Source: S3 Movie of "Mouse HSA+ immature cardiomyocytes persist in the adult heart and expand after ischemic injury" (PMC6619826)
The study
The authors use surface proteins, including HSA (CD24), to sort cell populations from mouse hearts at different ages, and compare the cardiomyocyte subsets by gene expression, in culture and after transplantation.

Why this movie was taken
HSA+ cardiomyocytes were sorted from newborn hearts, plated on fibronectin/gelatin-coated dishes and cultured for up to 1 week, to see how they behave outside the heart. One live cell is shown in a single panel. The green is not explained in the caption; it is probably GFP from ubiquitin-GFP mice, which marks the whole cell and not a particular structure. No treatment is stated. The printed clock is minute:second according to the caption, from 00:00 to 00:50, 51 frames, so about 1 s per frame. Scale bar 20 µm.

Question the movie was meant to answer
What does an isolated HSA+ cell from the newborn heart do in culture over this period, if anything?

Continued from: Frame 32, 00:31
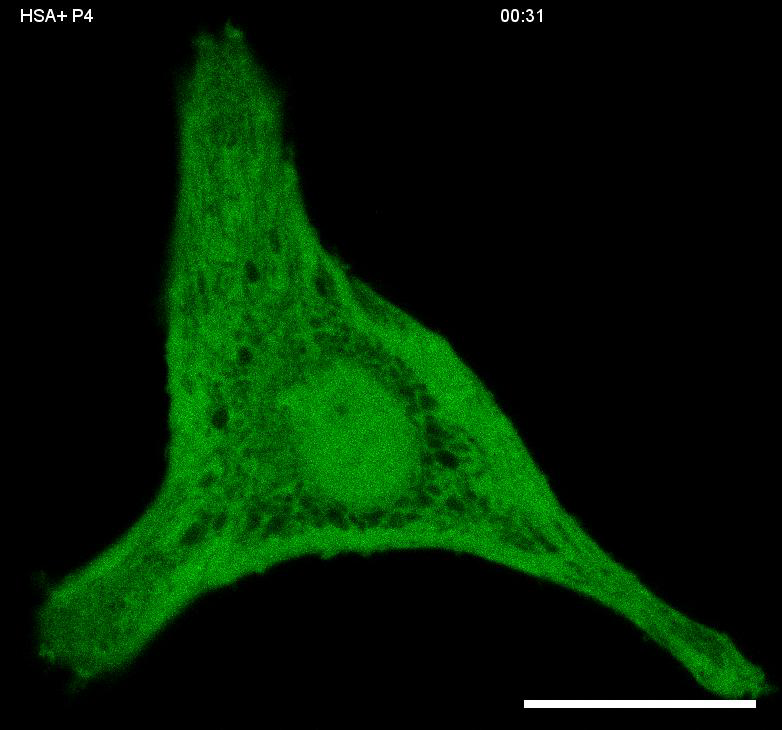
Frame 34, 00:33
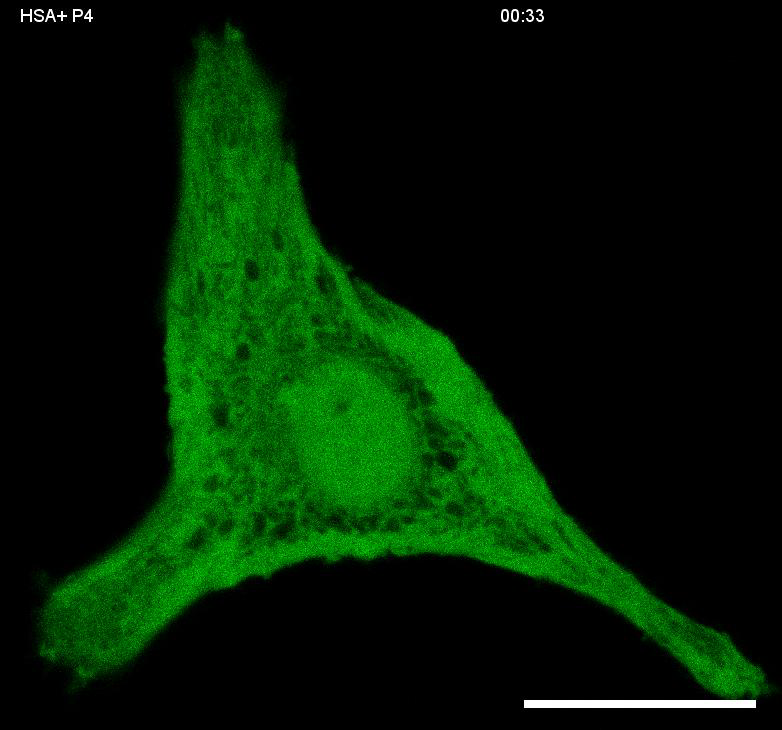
The cell rests for about a second, then contracts again with little warning: at 00:32 the organelles and margins sit almost exactly where they were at 00:31, so relaxation from the previous beat was already complete. By 00:33 the large body, its neighbour and the nucleolus-like spot move about 0.2 to 0.3 µm toward the broad arm. Dark bodies at the base of the thick lower arm instead move about 0.6 µm inward and toward the lower margin, and those at the base of the thin arm move nearly 0.5 µm inward from the other side.

The outer flank draws in by half a micrometre near the bend into the thick arm, as at 00:27, while the lower margin and opposite flank bulge by about 0.6 to 0.7 µm. Fibres running through the lower part of the cell are probably shortening between its anchored arms, displacing cytoplasm outward. Two arm bases moving toward each other between tips that hold cannot be stage drift, though some focal change may blur the large body. Rests of unequal length suggest an irregular rhythm, but one-second sampling cannot establish it.

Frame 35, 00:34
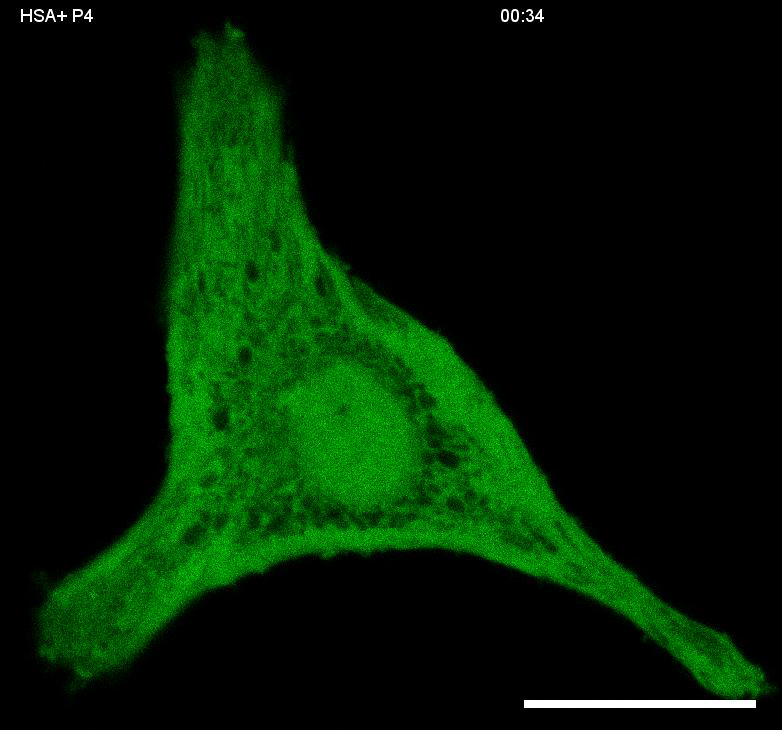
The cell relaxes within one frame: every displacement of 00:33 reverses, which supports reading that frame as a brief contraction of the lower cell. The large body, its neighbour and the nucleolus-like spot each move back about 0.2 to 0.3 µm away from the broad arm. Bodies at the base of the thick lower arm return about 0.6 µm toward the outer flank. That flank springs out by about half a micrometre near its bend, while the lower margin and opposite flank draw in by a similar amount, so the whole outline is back at rest.

Most likely myosin in the lower fibres has released, so the pulled bend recoils and the displaced cytoplasm flows back between three tips that still hold. Recoil completed in about a second suits a muscle-like relaxation better than slow cortical contractility of a non-muscle type. The large body regains its sharp outline, so its blur at 00:33 was perhaps a thickness change or motion during the scan. Calcium remains unreported.

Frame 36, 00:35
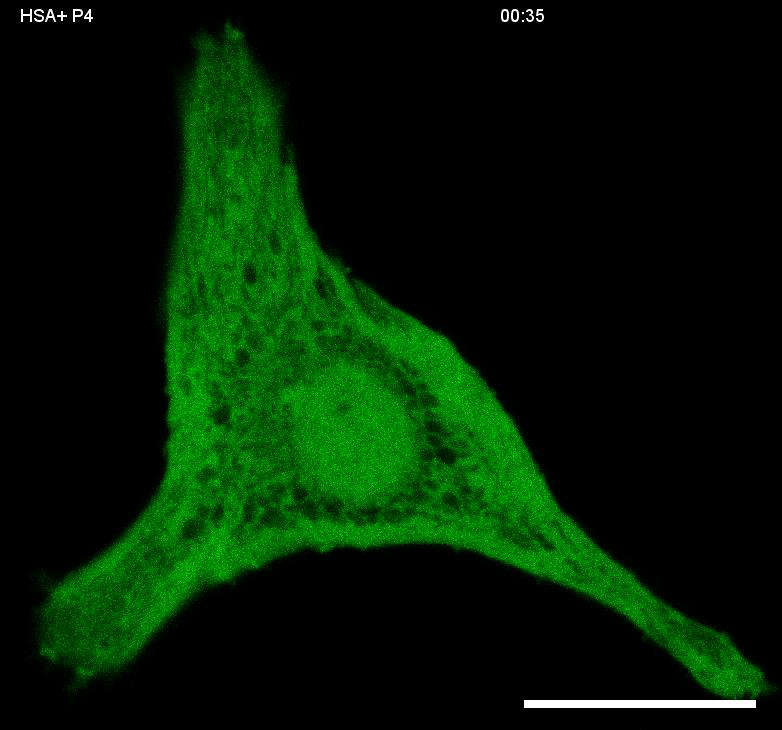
The cell contracts again straight after the release at 00:34, this time shortening between the base of the broad arm and the nucleus. The large body moves about 0.35 µm toward the broad arm, while bodies farther into the arm's base move about 0.2 µm the opposite way, so the cytoplasm between them is squeezed. Bodies below the nucleus and at the base of the thick lower arm are drawn up most, by roughly 0.5 to 0.8 µm. The broad arm narrows by about 0.4 µm and the flanks bulge by 0.1 to 0.3 µm, with all three tips holding.

This resembles 00:18 more than 00:30, so fibres across the same region are probably shortening and stretching the upper arm in series. The lower margin also draws in, by about half a micrometre, more than at 00:18. It had already returned to rest at 00:34, so recoil from the earlier bulge does not explain this; the lower cell is being pulled toward the broad arm. Visible events are now closer together, though sparse sampling cannot prove faster beating.

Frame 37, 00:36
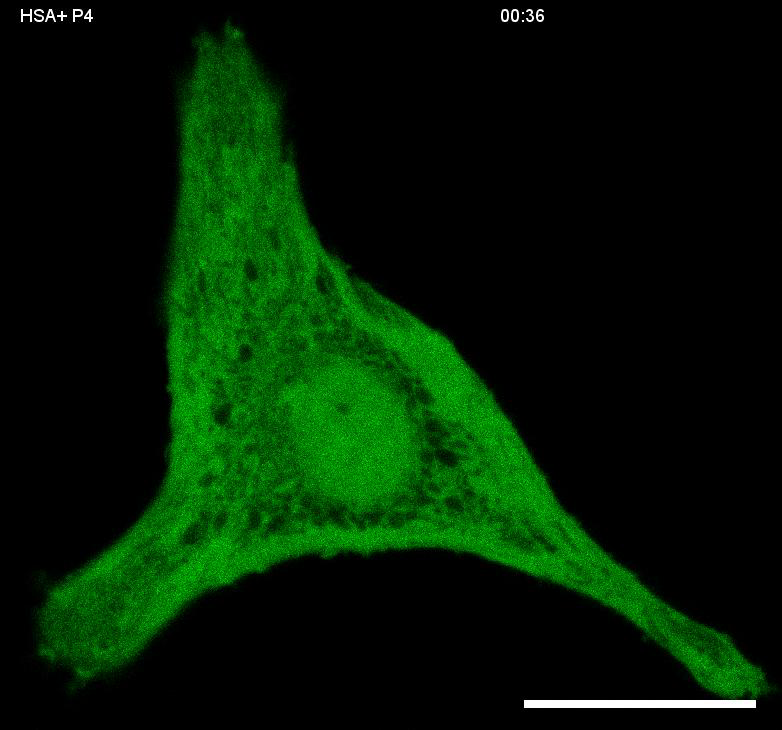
The cell lets go of most of the contraction at 00:35 within about a second, so that pull was another brief beat and not a lasting rise in tension. The organelles that had converged now spread apart. Bodies at the base of the broad arm, including the large body's neighbour, move 0.2 to 0.4 µm back toward that arm, while those below the nucleus and at the base of the thick lower arm drop 0.5 to 0.8 µm away from it. The lower margin moves outward by about 0.6 µm to its resting place, the outer flank draws in slightly and all three tips hold.

Probably myosin has released and the stretched cortex is recoiling, first in the lowest part of the cell. The large body and the nucleolus-like spot hardly move, which leaves them still about 0.2 µm closer to the broad arm than at rest, with the upper part of the opposite flank still bulging by about half a micrometre. Recovery is therefore incomplete around the nucleus, and some fibres there may release later than others or be pulling again.

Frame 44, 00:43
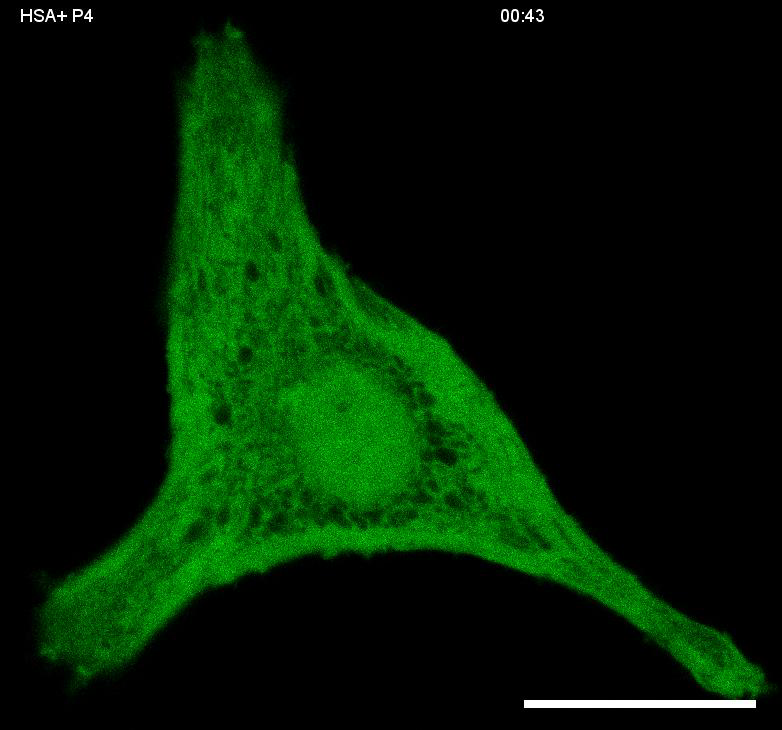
The cell makes one more movement before it rests. At 00:37 the large body and its neighbour swing about 0.6 µm away from the broad arm, which carries them 0.4 to 0.5 µm past rest, and bodies below the nucleus shift nearly 0.4 µm toward the thin arm, where the opposite flank bulges by 0.7 µm. This is too large and too far past rest for simple recovery, so a further pull, now away from the broad arm as at 00:28, is more likely. By 00:38 everything is back, and through 00:42 the organelles and flanks stay within about 0.1 µm. The close run of beats therefore did not build into sustained tension. Beats may come in irregular clusters, perhaps from unstable pacemaking or calcium release, though a short beat could fall between frames.

At 00:43 the lower cell moves again: the large body, the lower half of the nucleus and the cytoplasm beside it shift 0.2 to 0.4 µm toward the broad arm, while the cytoplasm above the nucleus stays still. The bases of both lower arms move inward by 0.2 to 0.3 µm and the lower margin bulges slightly. Small bodies sharpen below the nucleus, but a focal change would not draw both arms toward the middle, so this is probably a contraction.

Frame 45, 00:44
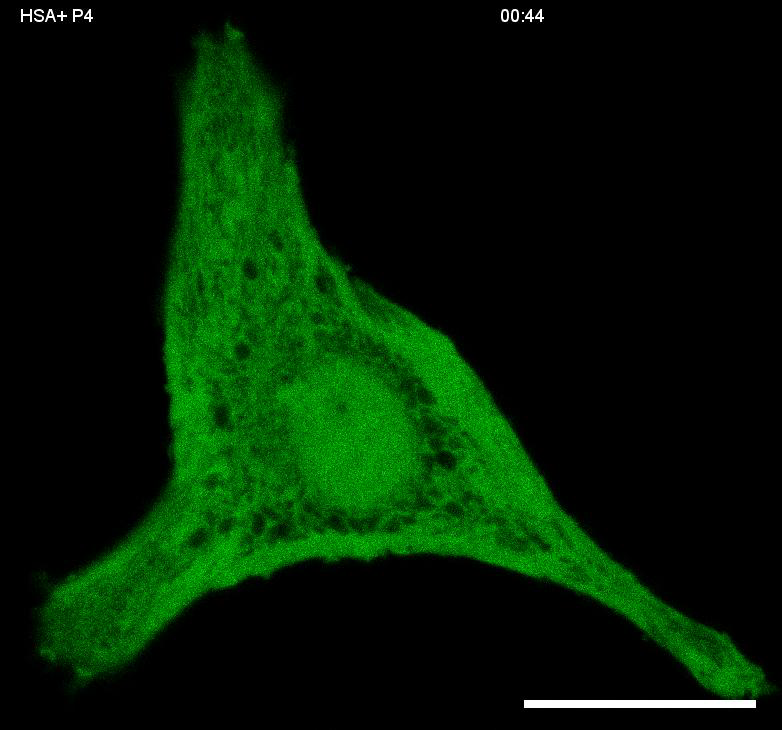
The cell contracts strongly in its lower part, where movement had already appeared at 00:43. Bodies at the base of the thick lower arm move about 0.6 µm toward the lower margin and slightly inward, and those at the base of the thin arm lie half a micrometre inward of rest. The nearby bend in the outer flank draws in by about half a micrometre, the flank above it bulges slightly, and the lower margin and opposite flank bulge by about 0.5 to 0.7 µm.

This repeats the 00:33 pattern almost point for point and at the same size, so fibres linking the lower arms are probably shortening and displacing cytoplasm outward. The large body and nucleolus-like spot barely move in this step, staying slightly toward the broad arm of rest, while the large body's neighbour shifts about 0.3 µm that way. The cytoplasm thus stretches between anchored tips rather than drifting with the stage. Outer flank, nucleus and far side all switch direction at nearly the same distance from the broad arm's tip. If the image is built up line by line, this may mean that the beat changed phase during the frame, so part of the stretch may be apparent.

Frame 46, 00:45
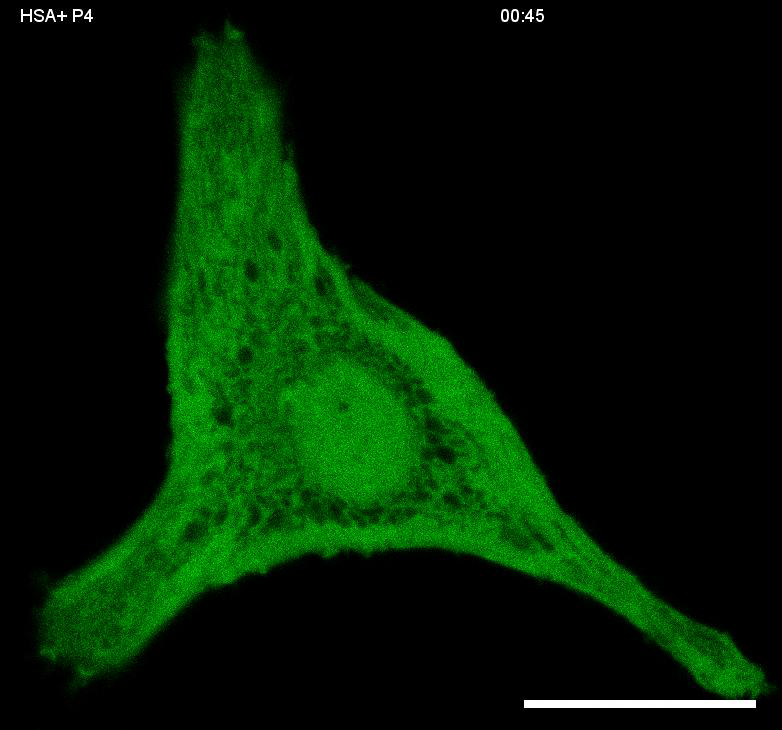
The cell releases the inward pull of 00:44 at its margins, but its lower interior is carried past rest, so relaxation and a new pull probably overlap. Bodies at the base of the thick lower arm move about 0.75 µm back from the lower margin, and that margin draws in by about half a micrometre. The outer flank springs out near its bend by a similar amount while the flank above and the opposite flank draw in, so displaced cytoplasm is probably flowing back as myosin in the lower fibres releases.

The large body's neighbour also returns, about 0.3 µm away from the broad arm, while the nucleolus-like spot barely moves and all three tips hold. The margins are now at rest, but the bodies below and beside the nucleus end 0.3 to 0.4 µm closer to the broad arm than at rest. This nearly reproduces the state at 00:43, one second before the last strong contraction, so the lower cell is probably still being pulled toward the broad arm. Small bodies below the nucleus sharpen in both frames, perhaps because the cell thickens in this phase.

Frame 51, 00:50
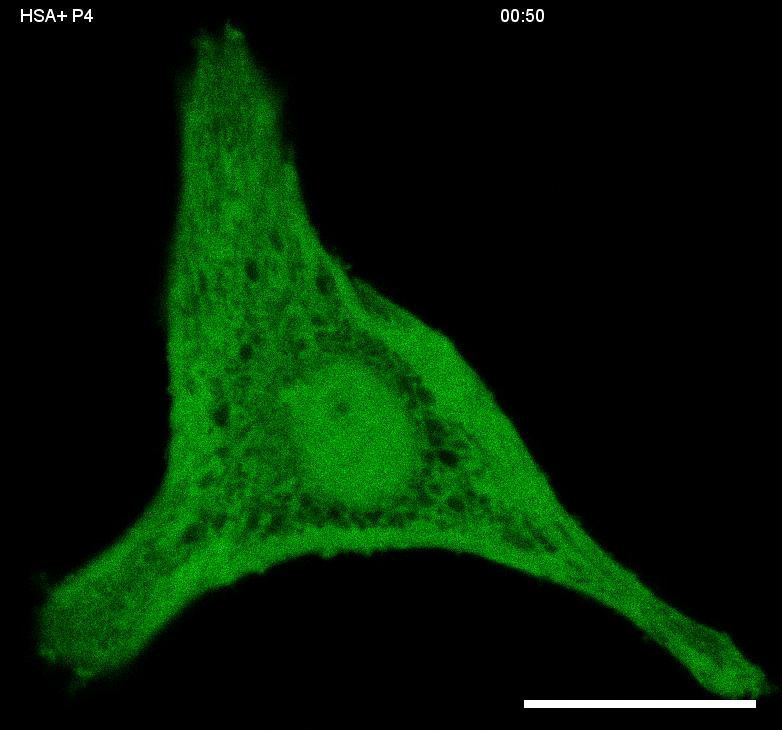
The cell does not stop at 00:45: at 00:46 bodies below the nucleus slide about half a micrometre toward the thick arm, the large body's neighbour lies about 0.2 µm away from the broad arm, and the lower margin and outer flank draw in slightly. This is either a late phase of the last beat or another small pull. By 00:47 everything has recovered, and the cell rests to 00:48.

At 00:49 it contracts once more. The large body jumps about 0.7 µm toward the broad arm and inward, the nucleolus-like spot moves about 0.35 µm, the bases of both lower arms move inward by about half a micrometre, and the outer flank draws in by 0.4 µm. By 00:50 the lower cell is back, but the large body and the nucleolus-like spot still lie about 0.2 µm toward the broad arm and the upper part of the opposite flank bulges. The movie therefore ends just before recovery is complete, in nearly the state seen at 00:36.

Over the whole movie, all three tips hold and organelles repeatedly return to within about 0.1 µm of their resting positions. This isolated cell therefore most likely beats spontaneously, without crawling or dividing. Without calcium or sarcomere reporters, and at one frame per second, the movie cannot establish the trigger, the true rate or its regularity.

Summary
An isolated heart cell, anchored by three arms, most likely shortens internal contractile fibres against adhesions that hold. Its cytoplasm stretches and bulges, then recoils, so organelles move by up to about 0.9 µm from rest while the arm tips barely move. Short contractions or their phases appear at 00:00, 00:04–00:05, 00:11–00:12, 00:14, 00:18, 00:27–00:28, 00:30, 00:33, 00:35–00:37, 00:43–00:46 and 00:49–00:50. The cell is still, within about 0.1 µm, at 00:06–00:10, 00:15–00:17, 00:19–00:26, 00:38–00:42 and in shorter gaps. The movie opens during one contraction and ends in the last stage of another. The same displacement pattern returns in separate events: 00:04 matches 00:18, 00:33 matches 00:44, 00:00 matches 00:28, and 00:36 matches 00:50. In other cardiomyocytes, calcium release drives such shortening and calcium removal ends it; neither calcium nor sarcomeres are reported here. I called the rhythm irregular, but regular beating sampled once per second could look the same. The cell shows no net crawling (its resting position changes by no more than about 0.1 µm), division or blebbing.

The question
The movie answers the question partly. This HSA+ cell stays attached and most likely beats spontaneously, with small, repeated, reversible contractions and no neighbour visible in the field. The best evidence is twofold. Patterns of movement recur almost point for point, and at 00:27, 00:33, 00:44 and 00:49 the bases of the two lower arms move toward each other by about half a micrometre each and then return. Stage drift, crawling or slow organelle transport would not explain this, although focal shifts and motion during scanning add uncertainty. The movie cannot give the beat rate, regularity or trigger. For comparison, isolated mouse cardiomyocytes in another study had mean intervals between beats from 0.12 to 5.3 s (PMC8178324), much of which this frame rate could not resolve. The companion movie captioned P4 is labelled P2 in its own frames, so the two files were probably swapped and this cell is probably P4. Its cell also shows brief movements separated by rest at about one frame per second. One cell, without an HSA− comparison, cannot say what is typical of HSA+ cells.

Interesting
1. Quiet runs of five to eight seconds alternate with active runs. The cell may beat in clusters, or a steady beat near the frame rate, or a multiple of it, may drift slowly through the sampled phases and hide while only the fixed tips are imaged. I cannot choose between these. Imaging at 50–100 frames per second with a calcium dye would separate them.

2. Different regions deform in different frames: the broad arm's base at 00:04 and 00:18, the lower cell at 00:33 and 00:44. Because each pattern recurs so faithfully, randomly firing fibre groups are unlikely. Probably one stereotyped beat is caught at a few phases, perhaps partly because the image is built up line by line: at 00:33 and 00:44 the direction switches at nearly the same level in the outer cytoplasm, nucleus and far side. A calcium wave crossing the cell or two fibre groups firing separately remain possible. Confidence is moderate. Fast calcium imaging with a live α-actinin or actin label would test this.

3. The tips hold while the interior moves, so the small amplitude may reflect a stiff substrate rather than weak force. In human stem-cell-derived cardiomyocytes, stiffer gels reduced whole-cell shortening but not the movement of individual sarcomeres (PMC13574337). I am confident about the nearly fixed tips but not about the force. Traction measurements on gels of different stiffness would test this, with blebbistatin to confirm that myosin drives the movement.

